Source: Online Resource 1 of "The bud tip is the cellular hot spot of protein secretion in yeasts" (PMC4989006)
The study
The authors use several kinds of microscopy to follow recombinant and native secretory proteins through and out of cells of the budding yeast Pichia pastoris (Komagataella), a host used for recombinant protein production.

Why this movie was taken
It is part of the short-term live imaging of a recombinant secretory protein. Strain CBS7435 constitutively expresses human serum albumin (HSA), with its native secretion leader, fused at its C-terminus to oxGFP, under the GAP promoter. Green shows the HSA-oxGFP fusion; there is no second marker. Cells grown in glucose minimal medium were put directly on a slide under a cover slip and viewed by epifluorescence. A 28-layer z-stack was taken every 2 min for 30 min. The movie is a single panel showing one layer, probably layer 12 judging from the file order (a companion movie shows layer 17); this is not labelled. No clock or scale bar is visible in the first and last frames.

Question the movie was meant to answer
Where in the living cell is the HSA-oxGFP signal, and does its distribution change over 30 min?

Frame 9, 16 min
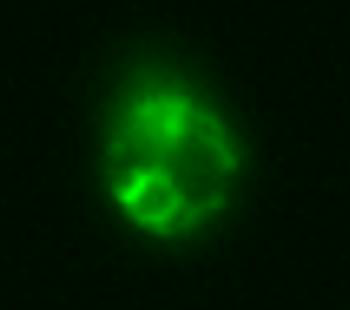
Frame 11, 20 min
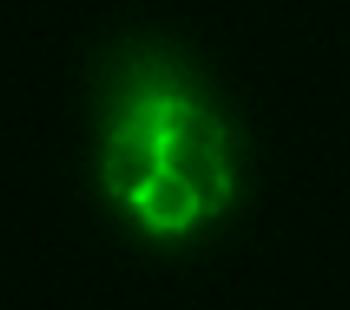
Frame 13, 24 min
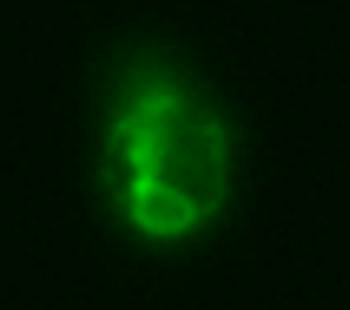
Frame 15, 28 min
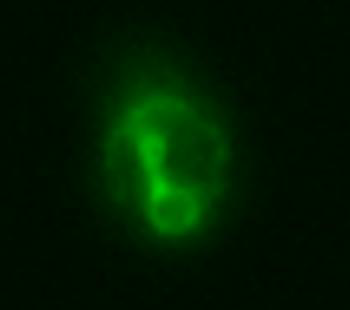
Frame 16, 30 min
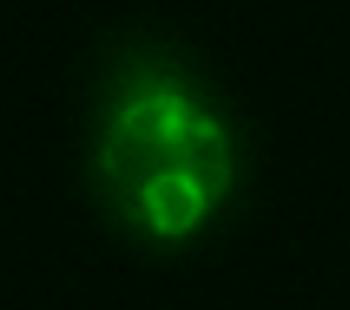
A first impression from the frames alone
A cargo-rich domain of the nuclear envelope persists and changes form instead of spreading out. Frames: at 16 min one segment of the closed ring is much brighter and thicker than the rest. It is a compact arc at 18 min, a knob projecting outward at 20 min, an arc reaching the foot of the strand at 22 min, and a compact junction at 24-28 min. Established knowledge: soluble lumenal protein in a continuous ER generally exchanges between regions far faster than this. Inference: the excess lasts about 12 min, so it is either extra membrane (stacked sheets, a perinuclear ER junction) or cargo with restricted mobility, such as slow-folding or chaperone-bound HSA-oxGFP. A nucleus-vacuole contact or an ER exit cluster is also possible. If the cargo is restrained there, the domain stays in the mother and could be a retention site.

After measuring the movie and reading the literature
Bright patch beside yeast nucleus: probably extra membrane
In one dividing yeast cell, part of the membrane around the mother's nucleus glowed about twice as brightly as the rest in seven successive images over 12 minutes, and extra folds of the secretory network are a simpler, though untested, explanation than cargo that cannot move.

The tests that would settle this finding, FRAP and a ratio to an inert ER-lumen marker, cannot be run on these files, and no independent cell repeats it. What follows concerns one cell.

Secretory cargo in yeast spends much of its time in the endoplasmic reticulum (ER), which includes the nuclear envelope. The first reader saw a bright segment on the mother's envelope that changed shape instead of spreading.

The bright segment is real: in 7 of 7 frames from 16 to 28 min its peak is 1.6-2.2 times the ring median, over 45-90 degrees. Shifting the ring centre barely changes this, and the frames are not clipped.

Its continuity is weaker. At 20 min there are two peaks, a knob and the foot of an ER strand; at 22 min one arc; at 24-28 min one spot at the strand foot. At 30 min the brightest side has jumped by about 85 degrees. One domain, or turnover between neighbouring attachments, both fit. Nor is 16 min an onset: the nucleus only then enters this plane, and the companion plane shows an uneven ring already at 2 min, 1.83. The ring near the bud is even in 3 of 3 frames, 1.09-1.17.

Persistent brightness does not show restrained cargo. A region with more ER stays bright however fast its contents exchange, and a soluble lumen reporter in S. cerevisiae exchanges even across the bud neck. In a blurred model, one or two deep extra sheets give 1.52-2.10, but doubling the concentration in an unthickened envelope also gives 1.56-1.88, so brightness cannot decide. Width favours added structure: the bright side is wider in 7 of 7 frames, which sheets predict and a thin concentrated envelope does not. A cargo-swollen envelope could also be wider, the joining strand contributes, and widening nearly vanishes at 30 min. Shallow sheets are too weak, and the highest background-subtracted ratios, 6.2-6.4, exceed every model tried. I put extra juxtanuclear ER at about 55%; leftover mitotic envelope, trapped cargo, a COPII site and geometry remain.

The paper prints this plane at 16, 20 and 30 min but does not discuss the segment in the passages read. The movie is layer 17, not 12: file or caption is swapped. Confocal cells give no support: the brightest angle wandered in both cells followed, with high noise.

Cargo-filled swelling of the perinuclear ER is known in this host for HBsAg, and one-sided expansion in drug-treated fission yeast. What remains new is a live view in one cell. A mother-retained cargo site is possible, about 5%.

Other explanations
1. Leftover division envelope (bridge remnant or excess mitotic envelope), about 15%; overlaps the best explanation. FOR: seen as the nucleus divides; the strand points towards the daughter nucleus in xy, whose lower edge is bright in the other plane at 22 min. AGAINST: the 16 min segment is at 155 degrees, the ring near the bud at about 80 degrees; the ring was already uneven at 2 min.
2. Restrained or locally concentrated cargo (slow-folding, chaperone-bound, or in a swollen envelope), about 12%. FOR: doubled concentration gives the observed brightness (1.56-1.88); authors infer folding is rate-limiting; HBsAg fills swollen perinuclear ER in P. pastoris. AGAINST: a thin concentrated envelope does not predict the extra width, though a swollen one would; the fusion is intact and clearly present outside cells (Fig. 2b); mobility untested.
3. tER/COPII cluster on or near the envelope, about 10%. FOR: HSA-oxGFP overlaps Sec13-DsRed puncta in Fig. 2. AGAINST: arcs of 45-90 degrees look longer than those puncta, but the 24-28 min spot could be one.
4. Geometry or focus alone (tilted envelope, rotating nucleus), about 8%. FOR: one fixed layer; the nucleus enters it at 16 min. AGAINST: outward knob at 20 min.
Nucleus-vacuole contact: not counted separately; bright segments in the companion plane mostly face away from the large dark region taken to be the vacuole, which was not marked.

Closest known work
Nearest: PMC3142206 (passages read): in P. pastoris, overproduced HBsAg stays in the perinuclear space, which bulges into irregular cargo-filled ER. Same: host, perinuclear site, recombinant cargo. Differs: EM, a retained lamella-forming protein, no dynamics. What is left as new is only a live view, in one dividing cell, of an uneven ring for a secreted cargo.
PMC12654915 (passages read): hydroxyurea or diamide makes S. pombe expand the perinuclear ER lumen on one side, transiently, with Bip1 accumulation. Same: one-sided perinuclear lumen excess. Differs: drug stress, other yeast, INM-ONM separation shown by EM.
PMC4009826 (passages read): in S. cerevisiae misfolded ER proteins are confined to the mother by a neck barrier; GFP-HDEL exchanges freely. Differs: no domain on the envelope described in the passages read.
PMC10298490 (passages read): review of envelope flares next to the nucleolus in mitotic delay.
PMC8627559 (passages read): GFP-HDEL, perinuclear ER inherited with the nucleus; no uneven ring described there.
PMC12090705: search result only, not opened.

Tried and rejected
Saturation, uniform brightness change and ring-centre error as the cause: rejected. First automatic ring centres were off at 24 and 28 min; replaced by checked centres, widths remeasured. Thin tubule, small junction and shallow sheets as the full explanation: too weak in the model. Brightness alone as a way to tell extra membrane from concentrated cargo: fails, both reproduce it. Confocal persistence: undecided; faint frames with ring contrast under 11 units (ratios 2.8-3.5) discarded. The 30 min far-side arc as the same domain: not supported.

